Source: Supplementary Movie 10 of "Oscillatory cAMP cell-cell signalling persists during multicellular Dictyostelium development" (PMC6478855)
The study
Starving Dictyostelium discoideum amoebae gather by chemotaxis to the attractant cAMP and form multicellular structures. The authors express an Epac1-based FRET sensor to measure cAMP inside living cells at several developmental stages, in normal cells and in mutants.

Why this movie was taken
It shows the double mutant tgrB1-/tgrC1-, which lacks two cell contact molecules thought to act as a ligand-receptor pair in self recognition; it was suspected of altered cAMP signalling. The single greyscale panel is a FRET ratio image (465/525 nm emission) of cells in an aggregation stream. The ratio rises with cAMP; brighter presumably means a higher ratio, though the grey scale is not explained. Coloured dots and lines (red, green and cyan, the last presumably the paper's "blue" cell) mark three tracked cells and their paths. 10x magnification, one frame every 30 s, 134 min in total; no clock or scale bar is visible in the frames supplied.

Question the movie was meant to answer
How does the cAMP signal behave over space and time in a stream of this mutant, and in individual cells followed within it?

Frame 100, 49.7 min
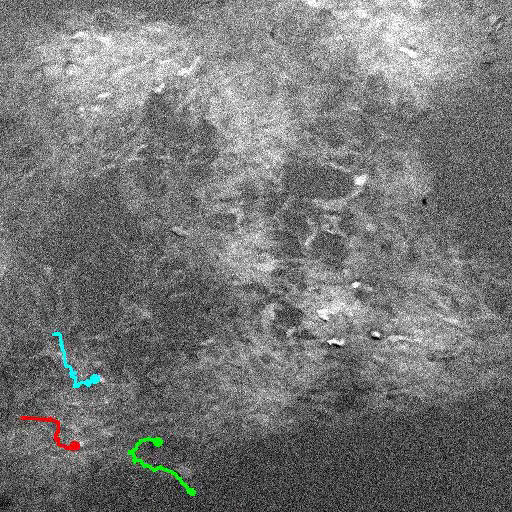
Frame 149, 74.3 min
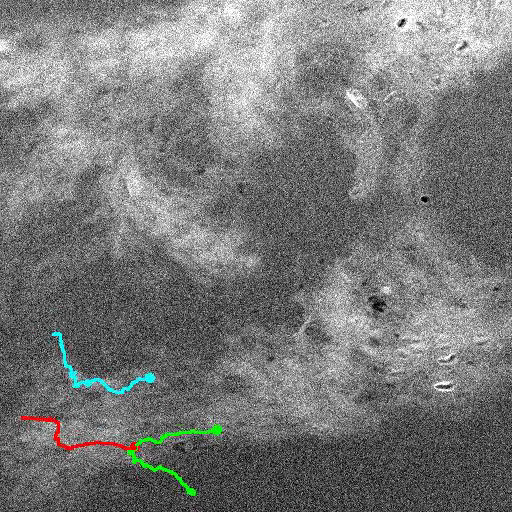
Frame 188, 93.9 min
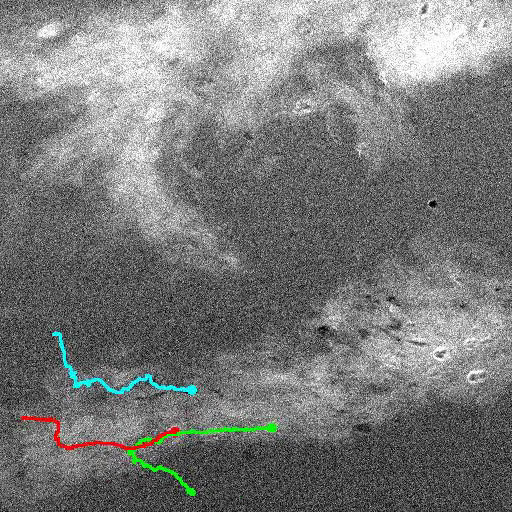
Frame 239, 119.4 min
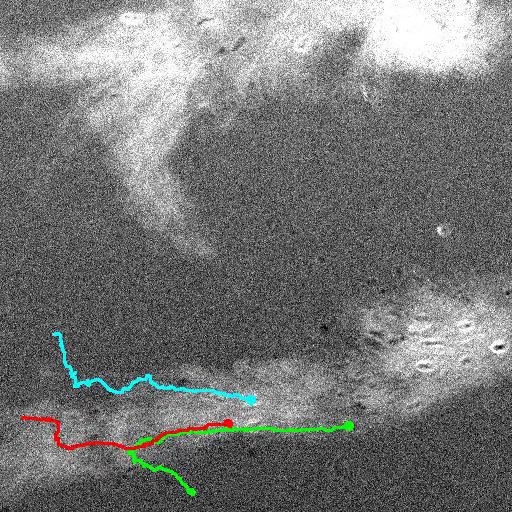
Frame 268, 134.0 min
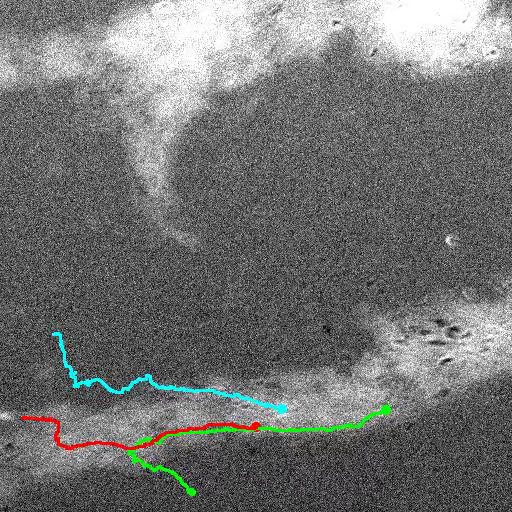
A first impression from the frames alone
A short extra cAMP pulse splits the troughs of a slow rhythm that keeps its period. Seen: the main cycle stays near 5 min throughout. From about 80 min many troughs split into two dips 1 to 1.5 min apart (notes), and the kymograph shows paired dark stripes late in the movie. The extra pulse travels with the main wave and spares cell-free ground. Inference: a second tempo is added without replacing the first. Cells may refire before full adaptation, two cell populations may respond with different delays, or two wave trains may overlap. A simple shortening of the period would not leave the slow beat intact. Caution: 30 s sampling gives only two or three points per dip, and there is no wild type here.

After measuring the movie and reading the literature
Paired cAMP dips appear within a steady rhythm
Part-way through this movie, the low point of each five-minute cAMP cycle in several mutant amoeba streams splits into two dips about 70 seconds apart while the five-minute beat continues, which the source paper already plots and describes as travelling pairs of waves.

Starving Dictyostelium cells relay cAMP as waves. In this stream of mutants lacking TgrB1 and TgrC1, the relay changes character part-way through. Early on, cells pass through one smooth low every five minutes. Later the low has a short pulse in its middle, so waves arrive in pairs.

Whether one cell fires twice could not be settled, and the role of the mutation was not tested.

The observation itself holds. After aligning many columns along the travelling wave, 9 of 10 troughs from 83.5 min are double, 67-83 s apart, against 0 of 10 before. Split troughs along the stream rise from 0-4% before 70 min to 86% at 120-130 min while the period stays at 5.0-5.5 min. Both dips occur in a single frame, no frames repeat, and cell-free ground shows no such rise. It is not general: the upper-left band splits, the upper-middle band hardly does, and the cluster splits unevenly.

Cell-sized patches give a mixed answer. A true double dip appears in 36% of 8 px patches, against 1% on earlier single troughs. Yet at 12 px the figure is 37%, where simulation expects about 64% if every cell fires twice and 37-52% for mixed populations. Alignment error also lowers the count, so neither is excluded. My tracking of the marked cells was too noisy to help; the paper's three traces do show splits. A source outside the field sending pairs remains open, and sensor saturation could hide further fast pulses.

Other movies show related behaviour but not the same lasting state. Movie 8, strain not stated, has intervals of 1-1.5 min at 5 of 6 spots before faster single beats. Movie 9, the same mutant, has one brief burst. Few spots were checked in Movies 2 and 5, by eye, without sustained pairs.

The finding is already in the source paper. Its Results describe wave packets in this movie travelling as pairs or threes with lows as little as one minute apart; Fig. 6 plots them; the Discussion proposes bursting in single cells and recalls streamer-F mutants. What remains is counting: the slow beat is unchanged, the spacing steady, and one neighbouring band stays unsplit. Faster imaging of sparsely labelled cells would decide whether one cell fires twice.

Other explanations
1. Two cell populations responding in turn (about 25%). Patch statistics are compatible with, or lean towards, this. Needs sparse labelling; cannot be run here.
2. Two wave trains from the source, e.g. an uneven two-armed spiral (about 35%, not exclusive of the others). For: the same mutant goes from one to two to 4-5 arms (Fig. 5). Against: dip spacing stays 67-83 s for 46 min, though a rigid two-armed source would also hold it constant. The source is outside the field, so untested.
3. Sensor saturation. The authors say the probe saturates at high cAMP. It cannot make a bump inside a trough, but may hide more fast pulses in the plateau, so 'one extra pulse' may undercount. Untested.
4. Aliasing, repeated frames or noise (under 3%): tested by single-frame profiles, frame differences, cell-free patches and aligned reconstruction; all against it. Spacing near two frames still limits the timing.
5. Simple shortening of the period in the stream: rejected, median stays 5.0-5.5 min.
6. Out-of-focus or optical change as the stream thickens (about 5%): not tested, as no raw channels are supplied.

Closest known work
Nearest: PMC6478855 (the source, opened): same movie, same paired waves, plotted and interpreted as bursting. New here is only the counting: 9 of 10 against 0 of 10 troughs, steady period, spacing 67-83 s, and one band in the field that does not split. Its cited streamer-F optical density work (trains of two and three) was not opened; known through checks. PMC10027319 (opened by passage): single- to multi-armed spirals in aggregates, relevant to rival 2; no doublets found in the passages read. PMC6345914 and PMC4404348 seen in search only.

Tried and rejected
Large-region averages hid the splitting. First reconstruction failed, repeated in a check. Scores on Movies 2, 8 and 9 found too few troughs, so traces and intervals were used. First patch test had missing values; the second did not require a bump and is withdrawn; a check replaces it with an early-trough control and simulation. First cell tracking stuck on start markers; second followed green and cyan throughout, red only late, too noisy to decide. Earlier wording that the cluster reached 0.8-1.65 was wrong; its values are 0.21-0.78.

